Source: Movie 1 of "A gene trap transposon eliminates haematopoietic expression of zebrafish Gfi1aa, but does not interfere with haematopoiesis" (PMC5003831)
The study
The authors inserted a GFP-carrying gene trap transposon into the zebrafish genome to find genes involved in embryonic blood formation. They screened embryos for GFP at 26 hours post fertilization (hpf) and characterised one line, qmc551.

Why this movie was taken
It is part of the first description of GFP in qmc551 transgenic embryos at 26 hpf. Green is GFP, reporting activity of the trapped gene's promoter; no other marker is shown and vessels are not separately labelled. After a title card, part A is a live view of the trunk and tail on a fluorescence dissection microscope, one image every 100 ms, pseudo-coloured, anterior left, dorsal up. Part B is a fixed embryo: an animated 3D maximum intensity projection of a confocal stack of the trunk (161 × 161 × 67.5 µm, 40x oil lens), starting anterior left, dorsal up. Movement of the view in B is animation, not time. A still projection of the stack carries green arrows, a red arrow and red arrowheads marking cells chosen by the authors; scale bar 20 µm.

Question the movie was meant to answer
Which cells in the trunk and tail carry GFP, what are their shapes and positions, and do any move in the live embryo?

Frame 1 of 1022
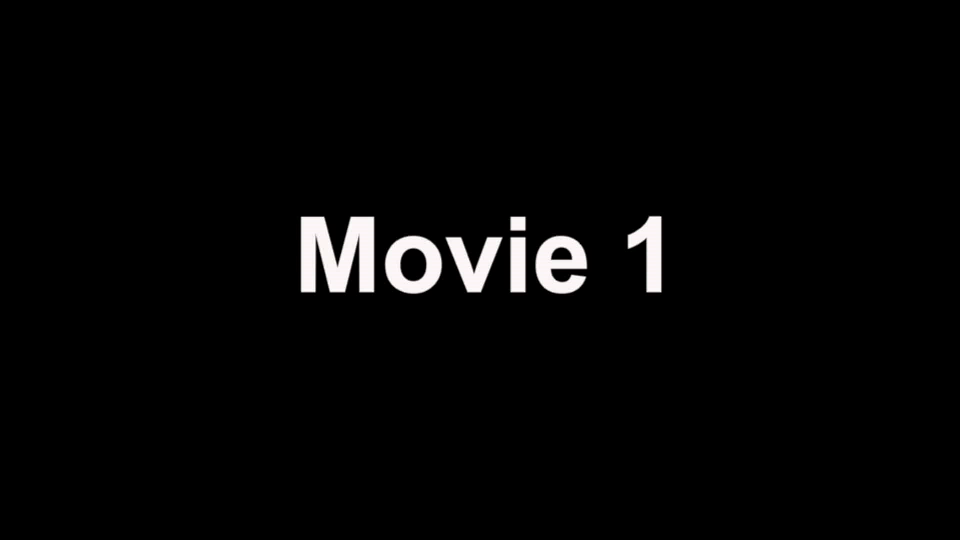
The system is the trunk and tail of a zebrafish embryo at 26 hours post fertilization, when blood formation is changing over. From other work, primitive red cells arise in the intermediate cell mass between notochord and yolk extension and enter circulation around this age, as the young heartbeat drives blood tailward through the dorsal aorta and back through the cardinal vein. Primitive macrophages and neutrophils crawl through tissue, while the posterior blood island in the tail holds further progenitors. Meanwhile some endothelial cells in the floor of the dorsal aorta are acquiring haemogenic identity; over the following hours to days they round up and leave the wall as blood stem and progenitor cells.

In qmc551, the inserted transposon places GFP under the trapped gene's promoter, so a cell fluoresces if it uses that promoter, or did so recently, since GFP is stable. Images every 100 ms can separate cells carried by flow from cells held in place, but are suited less to slow crawling. The fixed stack should then add cell shape and depth; with no vessel marker, vessel identity must be inferred from anatomy.

Only the title card is showing, so neither the GFP pattern nor the state of circulation can be judged yet.

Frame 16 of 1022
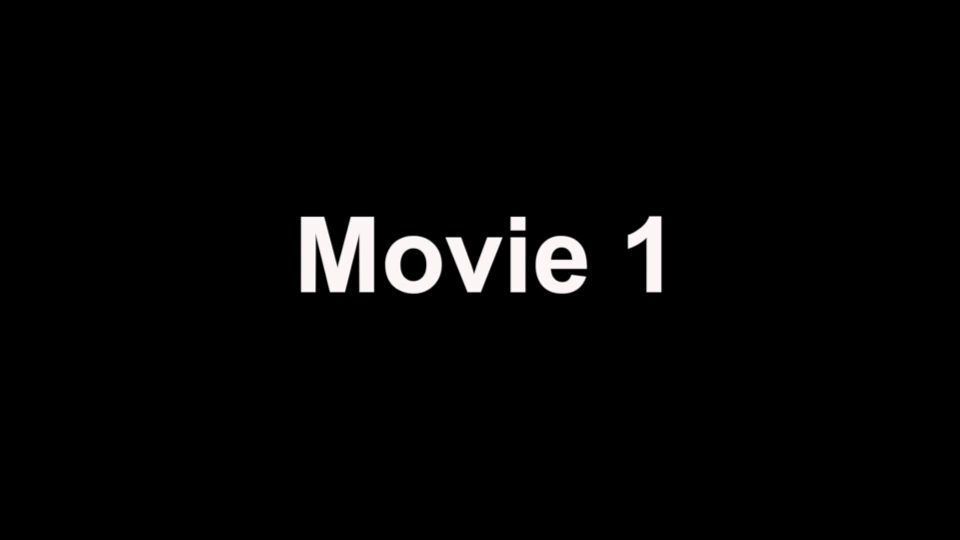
The embryo has not yet come into view: the title card still fills the frame, so this interval says nothing about which cells use the trapped promoter or whether blood is flowing, and no time has passed for the living tissue. The possibilities set out earlier, GFP in circulating primitive blood cells, in tissue-resident myeloid cells, or in the endothelium of the dorsal aorta, all remain open. The live view should begin to separate them, because cells carried in plasma should shift between images taken 100 ms apart, whereas cells anchored in a vessel wall should hold their place.

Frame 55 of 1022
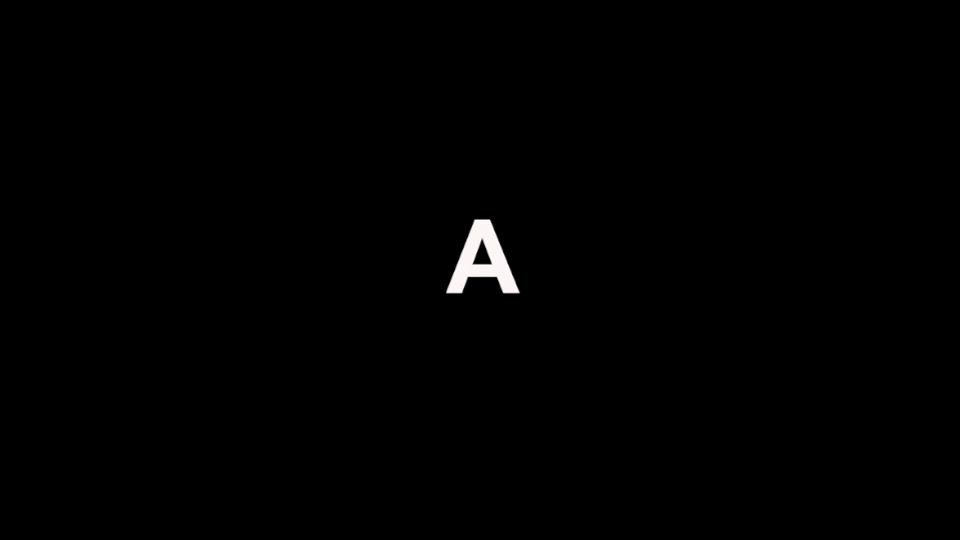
The embryo is still out of view: a card marking part A has replaced the title, so no GFP-positive cell, vessel or movement can be judged, and nothing has happened in the tissue between these frames. What follows is the live trunk and tail, where a beating heart, if circulation is established in this animal, would push any GFP-carrying blood cells in pulses, tailward beneath the notochord and headward more ventrally. One caution applies to reading it: a GFP cell that stays put need not belong to the vessel wall, because at this age many primitive red cells have yet to enter the flow, and a crawling macrophage would barely shift over a few seconds. Motion can therefore identify circulating cells, but stillness alone cannot identify endothelium.

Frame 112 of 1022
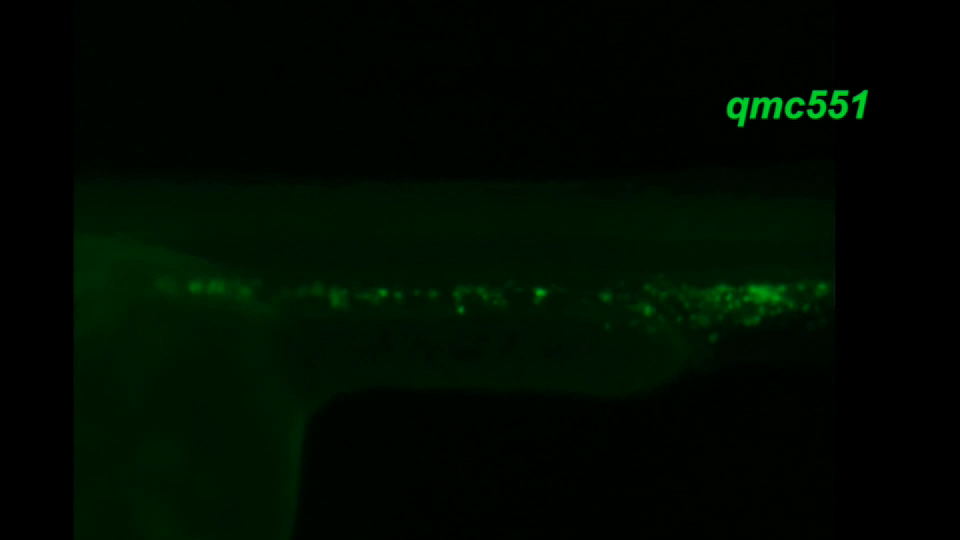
The trapped promoter is active in scattered individual cells along the embryo's blood-forming axis, now that the live trunk and tail are in view. GFP-positive cells form a broken, roughly single-file row just above the yolk and yolk extension, where the dorsal aorta and cardinal vein run. Behind the end of the yolk extension they become a crowded, deeper group, which fits the posterior blood island.

This pattern argues against a promoter used by all endothelium, which should outline continuous tubes and the intersegmental sprouts between somites; none show here. Sparse cells in the trunk could be haemogenic cells in the aortic floor, or primitive blood cells in or beside the vessels; the tail group probably includes blood progenitors. Brightness differs between cells, perhaps through promoter activity, GFP accumulated so far, or depth. The faint haze over yolk and trunk is probably autofluorescence.

One live view cannot show which cells are moving.

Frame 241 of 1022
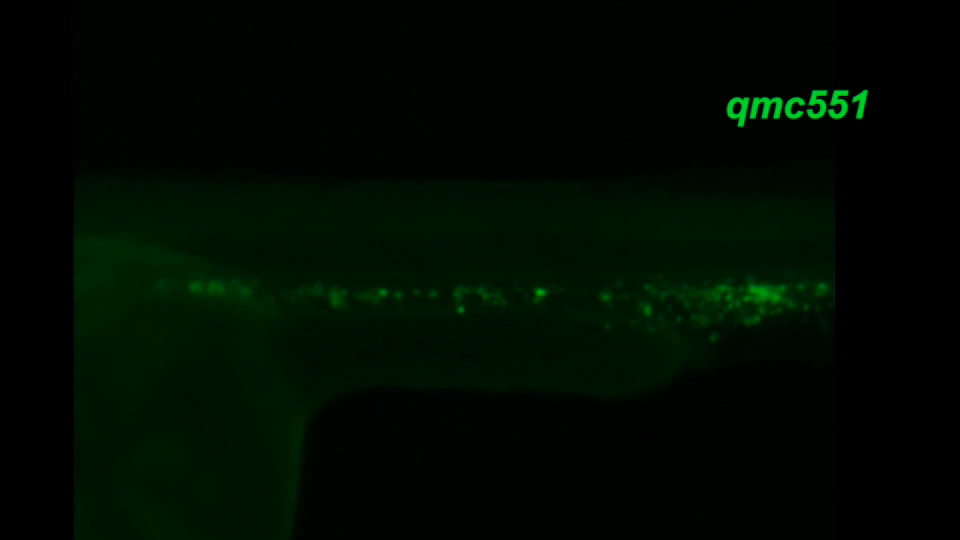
The heart is driving GFP-positive blood cells through two vessels, so circulation is established in this embryo. A dorsal file of faint cells advances tailward in steps, about one every 0.7 s, as expected of the dorsal aorta under a beating heart; one cell passes along the whole yolk extension into the tail in nearly 4 s. A more ventral file travels headward without a clear beat, as expected of the cardinal vein. One venous cell has stopped near the front of the yolk extension, so stillness for a second or two does not prove that a cell belongs to the wall.

The brighter cells keep their places. Most of those in the trunk lie between the two streams and none lies dorsal to the aortic one. This is where the aortic floor and the thin tissue between aorta and vein run, so haemogenic cells in or just below the floor are now the favoured reading, although upper vein wall or lodged blood cells remain possible. The resident cells of the posterior blood island and the lone cell ventral to it are also held, while flowing cells skirt the island's dorsal edge; the lone cell could be myeloid.

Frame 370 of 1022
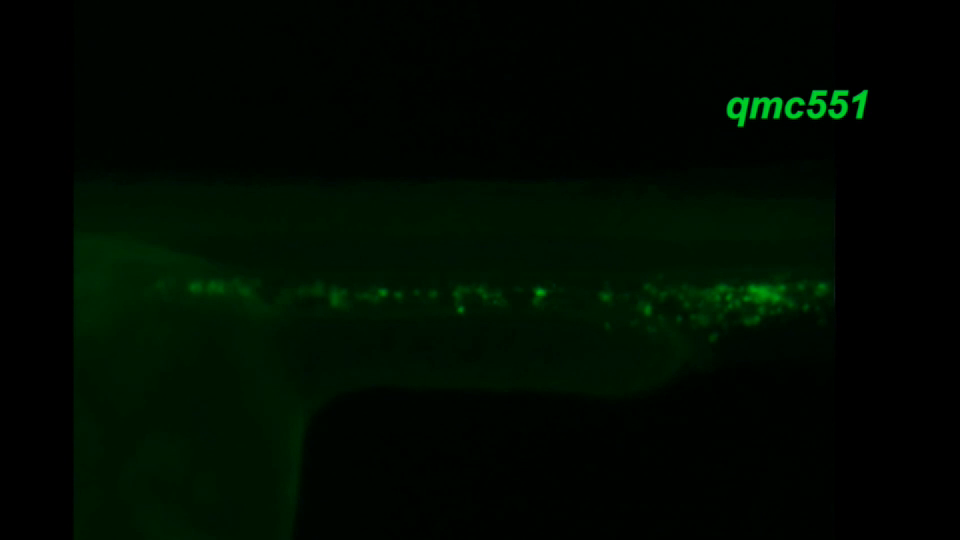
The two streams continue, so flow is steady over this interval of about 4 s: GFP-positive blood cells still step tailward in the aorta with each beat and return headward in the vein. The venous cell that had stopped near the front of the yolk extension, after resting for nearly 2 s, frees itself and moves on headward. It had therefore been lodged or slowed against the wall, and its release shows how a blood cell can briefly look resident.

The bright cells behave differently. Every bright cell between the streams, in the posterior blood island and at the lone ventral site keeps its position and brightness, and none rounds up, leaves or joins. This strengthens the case that they are fixed in or beside the vessel wall, with the aortic floor the likeliest place for the trunk row. Budding from the aorta, known from other work to take hours, would not be expected here.

The circulating cells carry less GFP signal than most resident trunk cells, and blur from speed is not the whole reason, because the venous cell was equally faint while it stood still. Circulating cells, probably primitive red cells, may thus use the promoter less, or be left with GFP made earlier; depth could also contribute.

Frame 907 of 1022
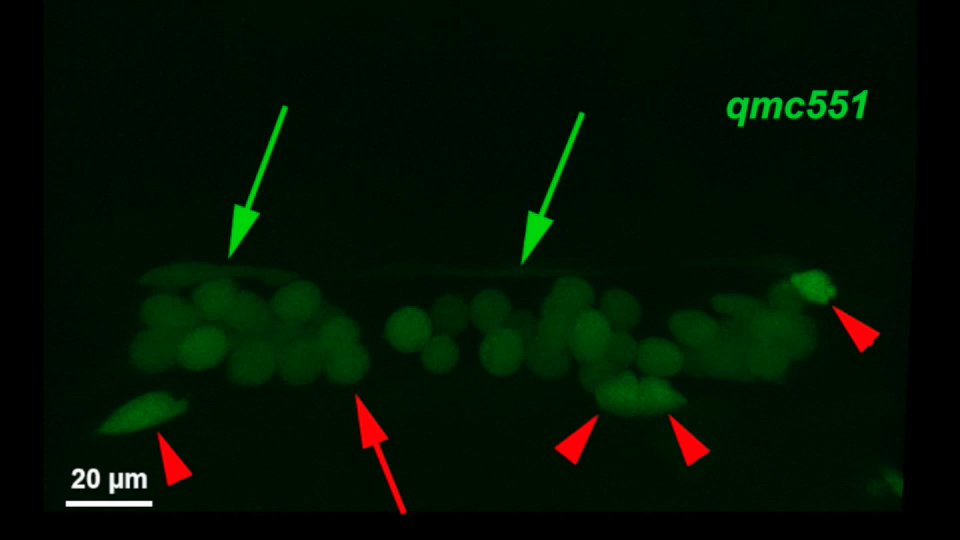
The trapped promoter is active in cells of at least three forms, which the fixed trunk separates after the living embryo has kept its aortic and venous streams running to the end of the live view. Smooth round cells about 10 µm across (red arrow) form a single bundle about 26 µm high, as blood cells filling one vessel would; they are probably primitive red cells. Thin, flattened cells, one nearly 40 µm long, lie along the bundle's dorsal edge (green arrows), as endothelium of that vessel's roof would. Brighter pointed or ruffled cells lie at the margins (red arrowheads): a pair presses against the underside, a spindle about 20 µm long stands just below and, in the turned stack, to one side, and a ruffled cell sits at the dorsal edge.

The vessel is probably the dorsal aorta. In the live trunk, bright resident cells lay directly beneath the aortic stream, and here the bright pair lies directly beneath blood. The ventral bright cells are then likely haemogenic cells in or near the aortic floor, the flat cells aortic roof. In a runx1 reporter, too, floor endothelium is bright and roof endothelium only weakly labelled, by protein left from earlier expression (PMC6687740). Without a vessel marker the vein remains possible, and the ruffled dorsal cell, and perhaps the detached spindle, could be myeloid.

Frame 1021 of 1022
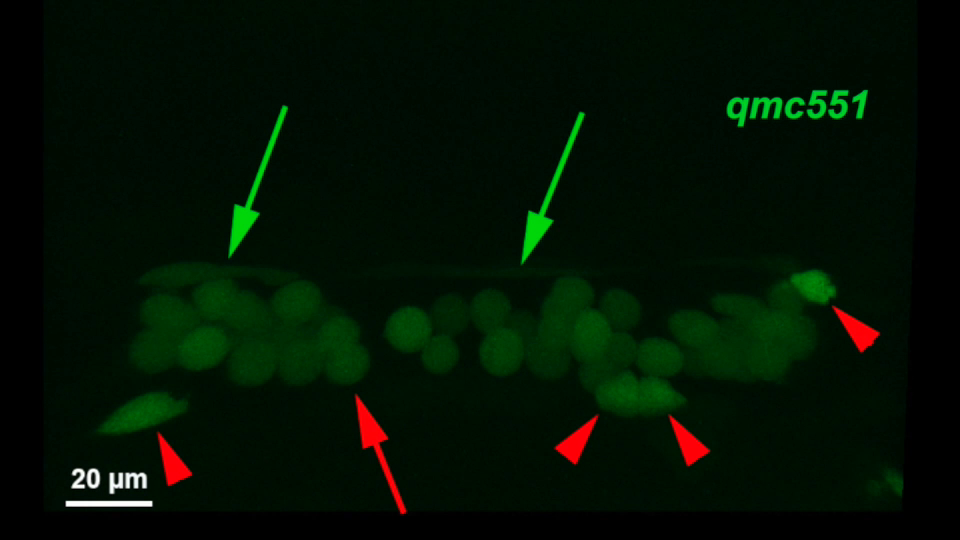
The system shows no change here: the tissue is fixed, and every GFP-positive cell keeps its shape, place and relative brightness, so this says nothing about how long cells stay attached or whether any would leave.

The held view does allow a tighter match to the live embryo. The bright, irregular cells along the ventral edge of the blood best fit the bright cells that stayed put beneath the aortic stream, while the dimmer round cells, packed as if filling a lumen, fit the faint cells carried by the flow. The flat cells are dimmer still and may have gone unseen in the live view. This match is a guess, since no cell was followed from one embryo to the other, and fixation stops flow.

The promoter is thus probably shared by primitive blood cells, strongly active cells of the aortic floor and weakly labelled flat endothelium. Proving that the bright ventral cells are haemogenic would need a vessel marker and live tracking over hours.

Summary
At 26 hpf, the trapped promoter in qmc551 is active in both circulating and resident cells along the embryo's blood-forming axis. In the live embryo (frames 112 to about 470; about 12 s, as each 100 ms image lasts about three movie frames), faint GFP-positive blood cells run tailward in a dorsal stream, stepping about every 0.7 s with the heartbeat, and return headward in a ventral stream: dorsal aorta and cardinal vein. Brighter cells keep their places, mostly between these streams in the trunk, and as a crowded group in the posterior blood island.

The fixed trunk (frames 907 to 1021) separates dim flat cells, round cells and bright pointed or ruffled cells. The likeliest reading is blood, probably primitive red cells, in the aorta, with weakly labelled endothelium in its roof and strongly labelled haemogenic cells in or near its floor. The vessel in the fixed stack is inferred, not marked.

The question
The movie answers most of this. Position: GFP lies in cells just above the yolk and yolk extension and, more densely, in the posterior blood island. Shape: frame 1021 shows thin flat cells dorsally (green arrows), round cells about 10 µm across (red arrow), and bright irregular cells at the ventral and dorsal margins (red arrowheads). Movement: individual faint cells can be followed through the trunk, tailward dorsally and headward ventrally, while the bright cells stay put from frame 112 to the end of the live view. Identity remains inferred. It is supported by this line's later movies, in which, from 31 hpf, bright GFP cells that also carry a kdrl endothelial reporter sit in the aortic floor, and by other work in which a mutant of this line's trapped gene, gfi1aa, has reduced primitive red cell marker expression (PMC8790037) and, among sorted aortic endothelium, gfi1aa marks the haemogenic cells (PMC6687740).

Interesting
First, GFP level goes with cell form: irregular cells are brightest, round cells intermediate, flat cells dimmest. Flat roof cells may hold GFP left from earlier expression, as in a runx1 reporter (PMC6687740), although a thin cell also contributes less signal to a projection. The pattern is clear in this stack; its cause is uncertain. Test with in situ hybridisation for the trapped transcript and GFP measured per cell volume.

Second, the resident trunk cells lie between the arterial and venous streams, where the aortic floor should be. I favour haemogenic endothelium with moderate confidence; lodged blood cells or myeloid cells in the tissue between the vessels could add to the row. Cross to kdrl:mCherry, stain for runx1 and a myeloid marker, and track for hours.

Third, one venous cell stopped for nearly 2 s near the front of the yolk extension, then moved on, staying faint throughout. Short arrests can therefore mimic residence, and speed alone does not explain why circulating cells look dim. Confidence in the arrest is high, in its cause low: adhesion, a narrow lumen or weak early flow could each hold a cell. Test with a vessel marker and flow slowed or stopped.

